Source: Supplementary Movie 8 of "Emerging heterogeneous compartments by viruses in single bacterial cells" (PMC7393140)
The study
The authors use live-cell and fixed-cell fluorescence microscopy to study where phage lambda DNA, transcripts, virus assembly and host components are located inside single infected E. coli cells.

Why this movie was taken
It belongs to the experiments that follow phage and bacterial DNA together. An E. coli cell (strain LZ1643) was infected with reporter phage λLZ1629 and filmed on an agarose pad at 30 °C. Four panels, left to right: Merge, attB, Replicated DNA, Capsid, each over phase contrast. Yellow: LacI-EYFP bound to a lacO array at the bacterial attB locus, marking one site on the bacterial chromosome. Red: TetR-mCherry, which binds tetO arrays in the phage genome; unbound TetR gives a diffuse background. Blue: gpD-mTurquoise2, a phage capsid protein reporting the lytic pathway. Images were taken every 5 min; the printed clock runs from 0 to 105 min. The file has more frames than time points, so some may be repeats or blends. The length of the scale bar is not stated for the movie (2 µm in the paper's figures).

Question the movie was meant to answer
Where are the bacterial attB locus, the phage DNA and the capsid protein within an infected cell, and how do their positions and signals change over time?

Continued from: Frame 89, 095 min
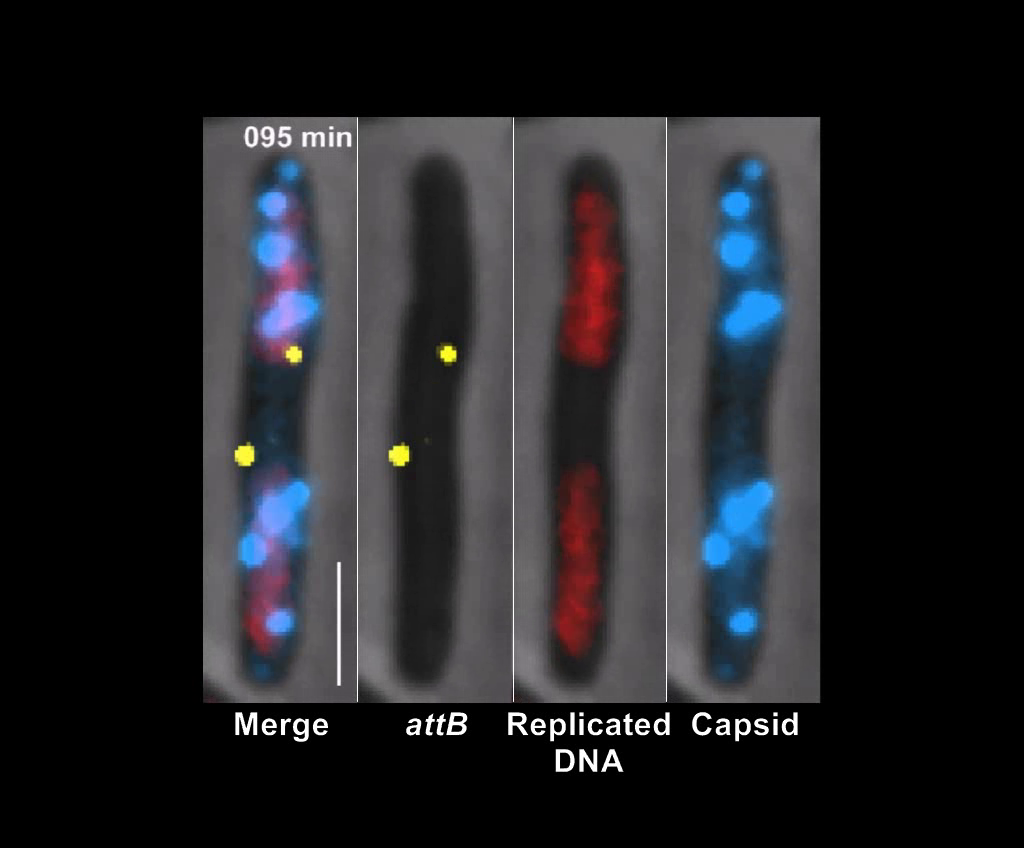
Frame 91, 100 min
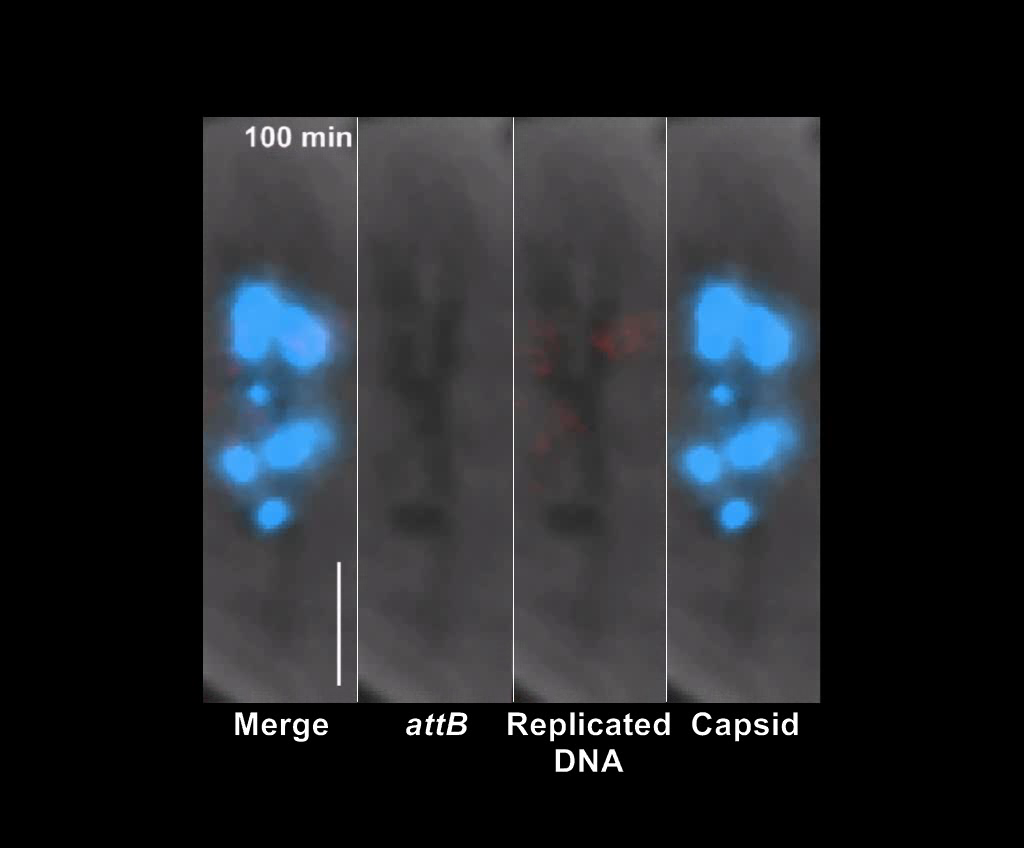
The phage has lysed its host, ending the infection between 95 and 100 min. The dense rod is reduced to a faint, irregular remnant, so the cell lost its contents within one imaging interval. In lambda generally, holin opens the inner membrane, endolysin cuts the wall and spanins disrupt the outer membrane; none of these is labelled here.

The reporters part ways. TetR survives only as weak patches, some beyond the former cell sides, so unpackaged phage DNA has probably spilled out while TetR was diluted or detached. Both attB foci vanish, which shows loss of detectable LacI at the locus, not necessarily destruction of host DNA. gpD stays in bright bodies that now occupy about half their earlier length along the cell axis yet spread wider than the intact cell. One compartment's foci probably merged into the two-lobed body, while the other's band and two spots keep roughly their arrangement. Soluble protein or free virions should disperse quickly, so these are probably head clusters or gpD aggregates trapped in debris and agarose. Infectivity is not shown.

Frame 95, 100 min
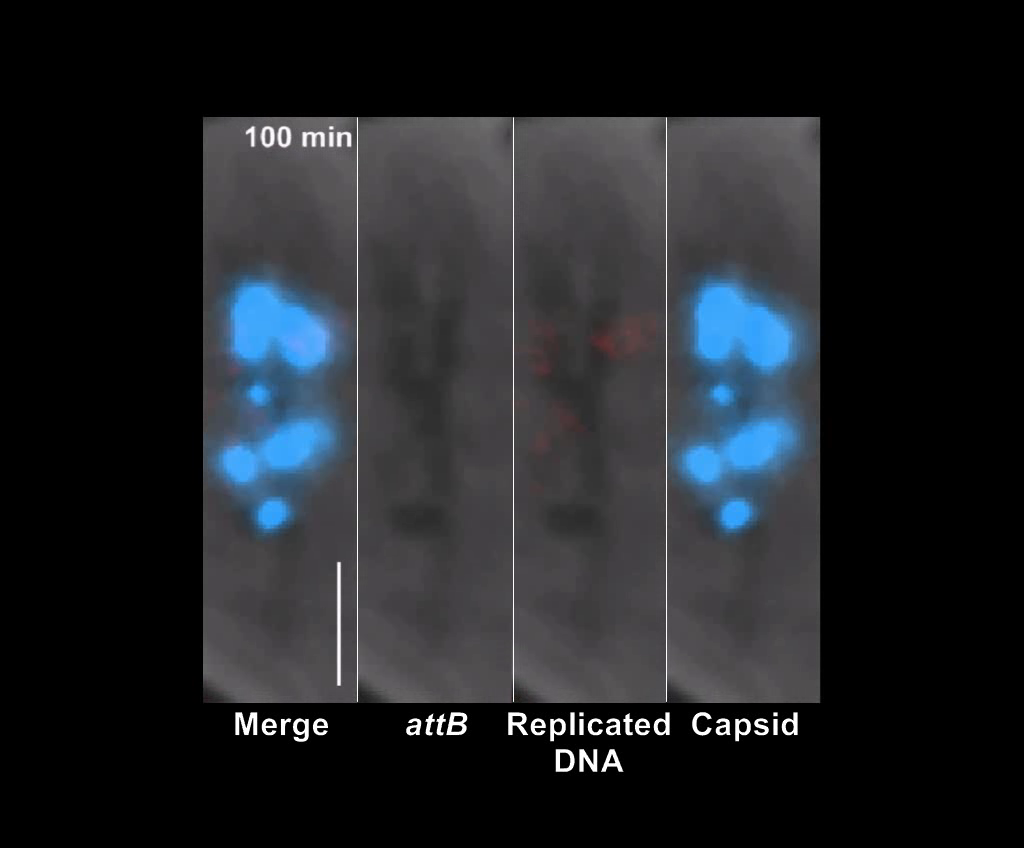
The lysed cell has not visibly changed, because the clock still reads 100 min and this is the same time point held on screen. The fixed gpD bodies therefore do not yet show that capsid material is trapped in the debris.

Within this time point, capsid protein and phage DNA are less closely matched than before lysis. One TetR patch overlaps a lobe of the largest gpD body and extends past it, while the other TetR patches lie mostly beside or between the gpD bodies. Leftover unpackaged genomes probably spread separately from the heads, and filled heads should hide their DNA from TetR anyway. A small gpD spot and a weak haze also occupy the space between the two main groups, perhaps heads or protein held by remnants of the envelope. If the large bodies are trapped, they should keep their arrangement at 105 min, whereas loose particles should thin out or scatter.

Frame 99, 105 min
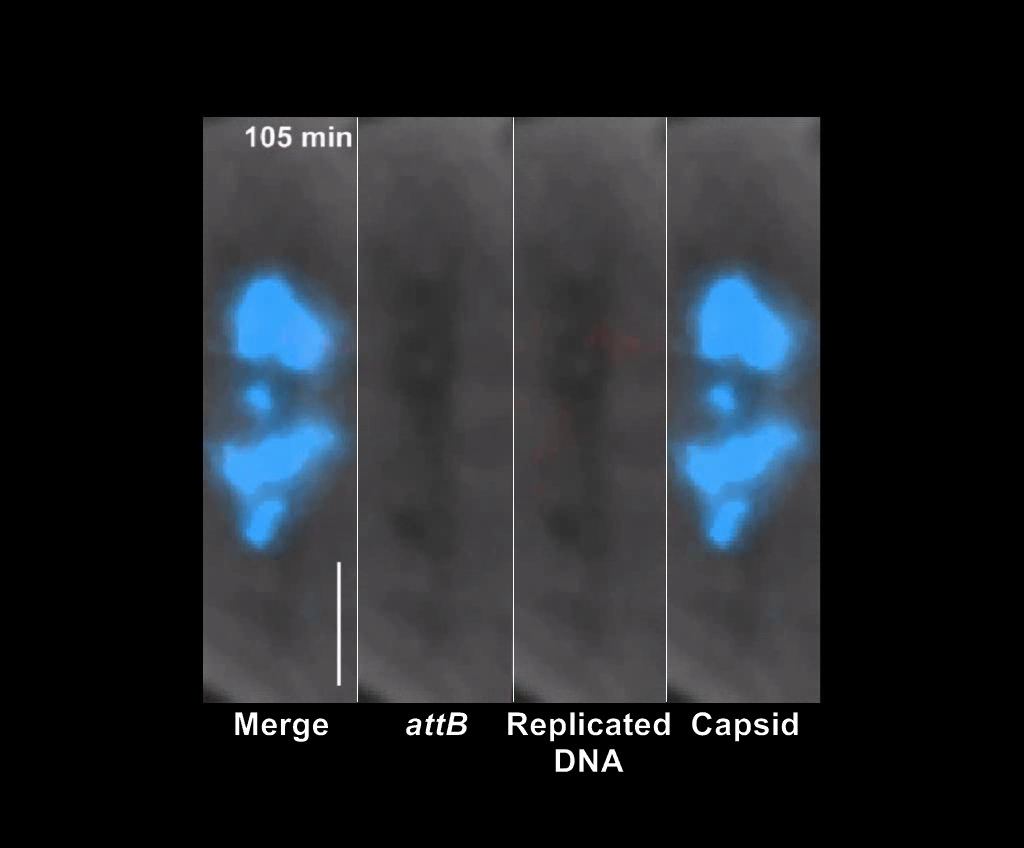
The lysed cell keeps shedding phage DNA signal, while most of its capsid material stays trapped. The TetR patches fade to barely visible traces, as expected if unpackaged genomes spread out or lose TetR once the reporter is diluted, though bleaching may contribute. attB stays undetectable, and the host remnant loses more contrast.

The gpD bodies keep their overall arrangement, as predicted for trapped material, but they are not rigidly fixed. The two lobes of the largest body blend further, a band and its neighbouring spot join into one oblique body, and the end spot stretches and shifts slightly outward. Head clusters or aggregates are probably loosening and sliding within collapsing debris. The bodies also look somewhat larger, but spreading, a focus change or late fluorophore maturation could explain that, and display saturation hides any change in total gpD. A very faint gpD patch near the former pole may be escaped material. Free virions would be hard to detect here, so the lasting bodies do not show that most progeny stayed behind.

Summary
Phage lambda took over this cell by building separate DNA compartments, making capsid protein in them and then lysing the host. TetR first gathered near one pole at 5 min and at two sites by 10 min. Both sites grew as free TetR disappeared, probably because replicating genomes titrated it. The host initially kept its own programme: attB resolved into two foci by 15 min, and the cell grew about 60% longer by 90 min, without visible constriction. The attB pair was widest apart at 30 min. From about 35 min the compartments advanced on it: by 80 min the TetR-free central region had shortened by about a third in a longer cell, and attB spacing had fallen, with small rebounds, to under a third of its peak. The host locus was thus squeezed between phage DNAs in position, though the pair reopened from 85 min.

Capsid protein appeared very faintly at 60 min and was clear at several sites by 70 min, reporting lytic development roughly 50 min after phage DNA foci formed. After 70 min compartment expansion slowed while gpD rose strongly and TetR dimmed, as expected if genomes were being packaged, though bleaching or dilution could contribute. The cell lysed between 95 and 100 min. TetR and attB signals were largely lost, while bright gpD bodies persisted at 105 min.

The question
The movie answers this clearly for one cell at the level of visible clusters. Phage DNA occupied two compartments, one in each half of the cell, with attB between them (25 and 60 min) and increasingly confined there (35 to 80 min). Capsid protein arose inside or beside those compartments (60 to 90 min), then spread weakly to the central region and poles (90 and 95 min). attB stayed apart until one locus overlapped a compartment edge at 95 min.

It answers only partly at the molecular level. attB is one chromosomal site, not the whole nucleoid; single genomes and heads are unresolved; and TetR probably becomes limiting. One cell cannot show how typical this arrangement is.

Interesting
1. The phage compartments never visibly merged before lysis. Each may descend from a separate infecting phage, or copies of one genome may have moved apart early. In a companion movie with a single-phage-DNA marker, marked phage DNA lay near opposite poles at 0 min and two replication zones later formed in the same halves, which favours separate infections as one route. The persistence is clear; the origin here is not. Coinfection with phages carrying different operator arrays, plus a nucleoid label, would test this.

2. Where the phage DNA grows seems to set where attB goes. Here the loci kept a similar distance from the flanking compartments from 40 to 75 min as those closed in. In companion movies, a central cluster had attB on either side and the loci moved toward opposite poles, a one-sided cluster had both loci displaced to the other side, and a non-lytic cell of the same strain separated its attB loci and divided. Pushing by phage DNA fits all of these, but the tightest closing at 80 min came without further narrowing, so compaction or chance motion also contributes. In an earlier population study attB drifted poleward in lytic cells, and blocked division, lack of host DNA replication and compromised elongation were offered as causes (PMC5300877). Lambda Kil blocks FtsZ ring assembly, including during lytic growth (PMC3961180), and could explain the missing constriction. I am confident of the pattern, not the cause. Compare a *kil* mutant and a replication-defective phage, with nucleoid and FtsZ labelled.

3. After lysis, the gpD bodies occupied about half the axial span the foci had at 95 min, yet stayed bright and spread sideways. Debris or DNA may hold head clusters together, or gpD may have aggregated. Retention is clear for 5 min; its nature is uncertain. Electron microscopy, DNase treatment during lysis and longer imaging with packaging mutants would help.

